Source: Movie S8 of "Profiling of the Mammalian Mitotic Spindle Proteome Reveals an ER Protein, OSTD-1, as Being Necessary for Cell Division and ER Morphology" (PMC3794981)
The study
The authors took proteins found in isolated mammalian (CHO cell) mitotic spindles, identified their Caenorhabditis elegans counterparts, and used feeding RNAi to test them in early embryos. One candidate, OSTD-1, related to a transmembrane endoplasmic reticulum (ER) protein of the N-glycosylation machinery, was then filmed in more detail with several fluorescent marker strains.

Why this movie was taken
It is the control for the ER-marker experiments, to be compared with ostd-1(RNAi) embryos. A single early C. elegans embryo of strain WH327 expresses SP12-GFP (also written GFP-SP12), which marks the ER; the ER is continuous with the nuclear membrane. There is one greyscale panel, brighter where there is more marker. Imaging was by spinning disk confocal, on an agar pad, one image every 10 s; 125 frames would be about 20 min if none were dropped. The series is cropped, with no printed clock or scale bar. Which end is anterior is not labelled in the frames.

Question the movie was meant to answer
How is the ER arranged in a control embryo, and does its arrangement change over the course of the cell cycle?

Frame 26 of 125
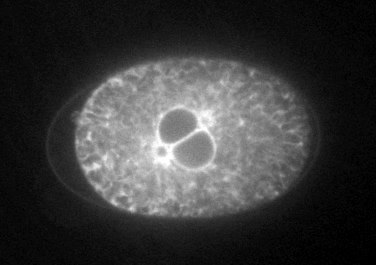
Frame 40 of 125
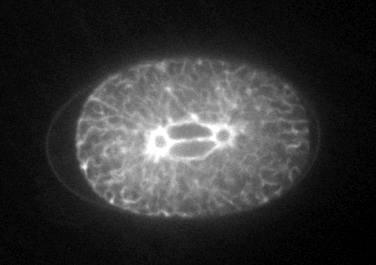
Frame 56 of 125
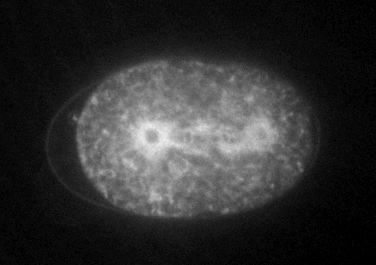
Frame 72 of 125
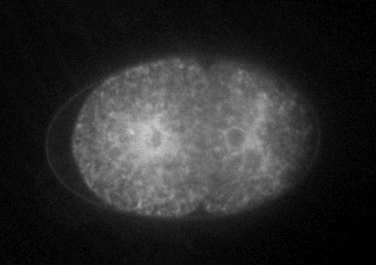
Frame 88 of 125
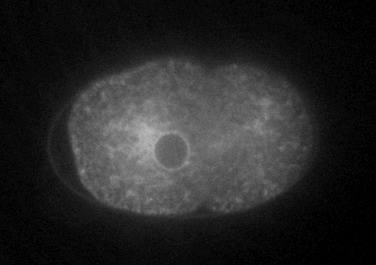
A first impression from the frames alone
ER divides the spindle interior into a ladder of several marker-poor compartments. Seen: at frame 54 SP12-GFP crosses the spindle in several bars, leaving a row of small marker-poor gaps; at frame 57 gaps remain beside the two slits that become nuclei. By frame 61 the two nuclear profiles dominate. The notes explain the two nuclei but not the additional gaps. Inference: ER may enter in transverse sheets on both faces of each chromosome plate and in the midzone, with the other gaps being dense microtubule or matrix zones that briefly resist membrane. They could also be transient mis-sealed envelope pockets.

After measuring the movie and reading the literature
ER membrane briefly splits the late anaphase spindle
In one control worm embryo, as the first division ends, the membrane sleeve around the spindle fills in as a short row of cross-bars, leaving about six dark gaps for roughly a minute; two become the daughter nuclei and the others fade.

The cause of this pattern cannot be tested here: no embryo carries ER together with chromatin or tubulin, and each image is one focal plane. The pattern itself can be, in one control embryo.

In the first worm division the spindle lies in a sleeve of ER whose interior is marker-poor. Up to frame 51 this is one smooth lumen; faint bars appear at 52-53, a ladder is clear at 54-57, and two nuclear slits then dominate. The axis shows six dips in 5 of 5 frames from 53 to 57, against two and three at 49 and 50. Five or six of the six mean positions recur in each frame, while off-axis lanes average 0.9-2.3 and never exceed four; those positions came from the same movie, so this shows stability, not independent prediction.

Several measurements do not help the claim. Contrast and persistence are no greater than in neighbouring ER. Cross-spindle alignment beats every off-axis lane in four of five ladder frames, but fails at 56 and is already high before the ladder.

Two gaps, at 0.32 and 0.66 of pole-to-pole length, become nuclei. In one tubulin-histone control, chromatin lies only at 0.30-0.33 and 0.68-0.72, so the four other gaps are probably not chromatin, an inference across embryos. Weak pole-side dips last to frame 64.

One of one other testable ER movies repeats this in part. S9, an RNAi embryo, has pole-side and weaker midzone-side gaps beside each forming nucleus, but its central midzone is mostly filled, and its alignment fails at frames 64-66 before passing at 67-70. S10 has no comparable spindle. Repetition among controls is untested.

The best reading is uneven filling during nuclear envelope reformation: membrane lies on both sides of each plate while adjoining spindle segments briefly stay marker-poor. The reader's 'both faces' idea fits; 'sheets' and 'microtubules resist membrane' are untested. Crossing tubules seen in one plane remain the main rival; mis-sealed pockets are unlikely.

The source paper prints the pattern in Figure 4D and 4T, yet its text and legend mention only ER surrounding the spindle and envelope reassembly. Figure 3 shows the chromatin control without ER. The nearest opened paper, PMC9296133, describes envelope formation in this embryo with this marker; I found only the transient gaps beside the chromosomes undescribed, within a limited search. It is a modest, uncommented intermediate of a known process.

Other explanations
1. Irregular ER tubules crossing a thin spindle that look ladder-like in one plane (about 20%). For: amplitude and persistence match off-axis ER; alignment is high even before the ladder and fails at S8 frame 56 and S9 frames 65-66. Against: stable positions confined to the spindle, order about the plates, partial recurrence in S9.
2. Mis-sealed envelope pockets (about 4%). For: gaps are bounded on several sides. Against: they flank both plates in 2 of 2 bipolar embryos and fade; S4 shows no chromatin there. Not excluded by a marker in the same embryo.
3. Compression, duplicate-frame or motion artefact (about 2%). Against: visible in raw pixels over several frames, in S9 and in the printed still.
4. Lengthwise inter-pronuclear membrane seen obliquely (about 4%). For: S9's P1-side gaps are doubled across the axis. Against: explains the doubling, not the cross-bars.

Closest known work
Nearest, PMC9296133 (opened, passages; figures not viewable): same embryo, division and marker; the envelope forms about 100 s after anaphase onset and SP12:mCh appears around segregated chromosomes. What is left as new is only the transient gaps beside the chromosomes.
PMC10668030 (opened, passages): the envelope first wraps chromatin free of microtubules and the microtubule-dense core closes later. Same principle, but about holes at chromatin and mainly meiosis.
PMC4331435 (opened, passages): Drosophila embryo ER ensheathes the spindle, surrounds daughter nuclei and enters the central spindle at telophase. Same sequence, one midzone accumulation rather than a ladder.
PMC8956289 (opened, passages): inter-pronuclear membranes persist until scission near anaphase onset; may explain S9's doubled gaps, not cross-bars.
PMC8491657 (opened, passages): Drosophila neuroblast spindle envelope reseals at sites defined by the central spindle; related partition, other organism.
PMC12495482 (opened, passages): ER is excluded from the C. elegans meiotic spindle through metaphase I; not mitotic anaphase.

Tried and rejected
Dip amplitude and frame-to-frame correlation: not discriminating. Cross-spindle alignment: supportive but not specific; high at frames 49-50 before any ladder, fails at S8 frame 56 and S9 frames 63-66 on at least part of the test (a check gives S9 63 as passing, 64-66 as failing). Repeat in S10: rejected, no normal bipolar spindle. All gaps as chromatin: rejected from S4 positions. Literature: no description of the ladder in searches 18-20, 22-23, 27-29, 32-33; a check was refused (limit), and papers outside the open set were not read, so absence from print is not established.

